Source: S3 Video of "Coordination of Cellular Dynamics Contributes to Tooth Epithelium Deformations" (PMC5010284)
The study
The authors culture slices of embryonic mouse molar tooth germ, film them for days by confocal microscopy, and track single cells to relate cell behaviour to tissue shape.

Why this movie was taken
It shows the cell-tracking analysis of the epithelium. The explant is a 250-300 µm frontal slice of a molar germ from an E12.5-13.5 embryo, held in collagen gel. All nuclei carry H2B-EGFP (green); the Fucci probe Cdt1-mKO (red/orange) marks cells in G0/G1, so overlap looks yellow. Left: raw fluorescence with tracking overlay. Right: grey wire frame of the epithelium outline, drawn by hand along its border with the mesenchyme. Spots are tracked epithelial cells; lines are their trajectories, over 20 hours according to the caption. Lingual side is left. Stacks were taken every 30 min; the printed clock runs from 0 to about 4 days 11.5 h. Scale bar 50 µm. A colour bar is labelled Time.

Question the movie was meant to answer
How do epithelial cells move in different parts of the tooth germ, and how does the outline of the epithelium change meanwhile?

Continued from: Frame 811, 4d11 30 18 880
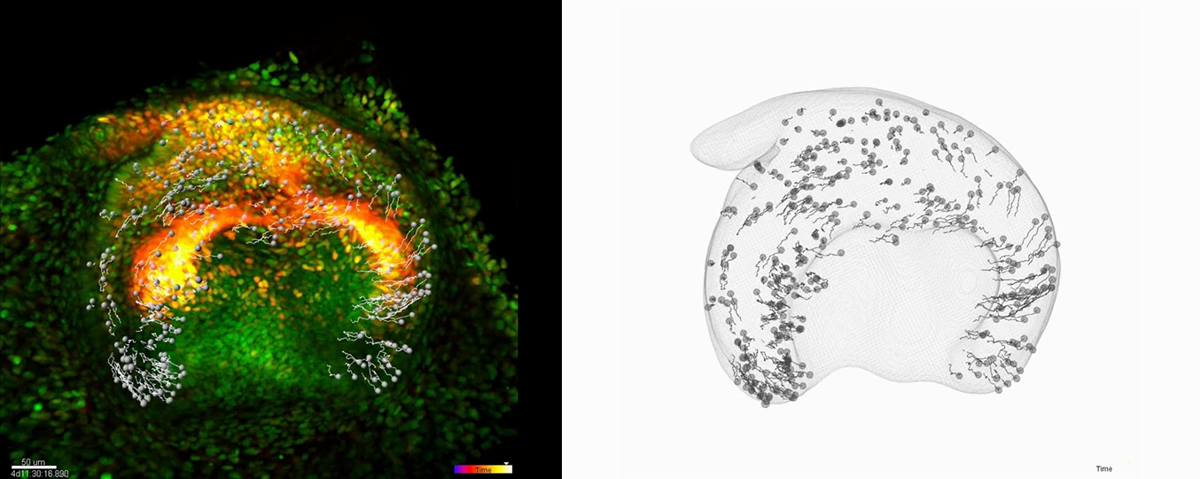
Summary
The tooth epithelium folds around its mesenchymal papilla while proliferation becomes regionally restricted. At 0 h it is a bud with a G0/G1 group at its base, which narrows over the first hours. Until about 20 h the bud mainly enlarges. From about 16 h epithelium and nearby mesenchyme turn Cdt1-mKO-positive together. From about 22 h this resolves: the lingual and middle base stays bright and compacts into a dome, probably the primary enamel knot, while its flanks and the mesenchyme lose the signal by about 31 h. From about 37 h the base dents, and by 44 h two cervical loops hang beside it, making a cap.

The loops then lengthen past a nearly stationary arch; the lingual loop pauses from about 2d15h to 3d00h while the buccal one catches up. From 2d11h strong Cdt1-mKO signal spreads along the inner enamel epithelium, crossing most of the roof by 3d09h and extending down both arms by 4d11h. The loop tips stay largely Cdt1-mKO-negative, so they probably keep cycling, though the lingual tip is too dim to judge well late. By the end the germ is roughly three times wider and approaches early bell shape. Known knot signals such as Shh and Fgf4 may coordinate this, but none is visible here.

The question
Movement differs by region and stage. Early lingual nuclei stay tangled near their border, while basal and buccal ones travel farther (0d20h). During capping, lingual nuclei follow long, nearly parallel paths toward their loop, while buccal loop nuclei stay clustered (2d07h). Later, buccal nuclei move outward with the swelling flank, even within the loop, and lingual nuclei pack toward their tip (3d20h, 4d11h). Meanwhile the outline changes from bud to deep cap, chiefly as loops extend past a held centre.

The movie answers this descriptively but only partly: it shows where nuclei go, not what drives them. A growth and adhesion model reproduces the main tracked movements (PMC5843354), yet in other explants capping continued with proliferation blocked, pointing to cell-shape change (PMC6761786). In the authors' companion clip, loop-apex cells visibly change outline within two minutes while dental lamina and knot cells hardly change, which fits active motility at the loops, although that field shifts. Shared tissue drift, selected tracks, one explant and a hand-drawn outline limit the conclusion.

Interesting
The knot emerges from a G0/G1 phase shared by both tissues and includes lingual base cells that were Cdt1-mKO-negative at 13 h. Confidence is high for the shared rise and its regional resolution, low for its cause: recovery from slicing could synchronise cells, or the tissues could signal to each other. Slices allowed to recover for different times, with EdU pulses and an Shh reporter, would separate these.

The G0/G1 domain later expands from the knot region along the inner enamel epithelium. Confidence is high for the spread, moderate for in-place G1 lengthening over displacement. Photoconverting knot cells, with EdU labelling and Shh or Fgf4 reporters, would separate these.

The traced surface comes to span the cavity between the loops: absent at 2d07h, just visible by 2d21h, over half the cavity depth by 3d09h and most of it by 4d11h. The epithelium may be forming a cup, as known anterior and posterior loops would suggest. Confidence is moderate, since the outline is drawn and projected. This wall could also explain the Cdt1-mKO-positive nuclei in the upper papilla from 3d15h, which first touch the palisade and then multiply after 4d06h; papilla cells lengthening G1 are the alternative. Optical sections stained for E-cadherin, laminin and an odontoblast marker would decide both.

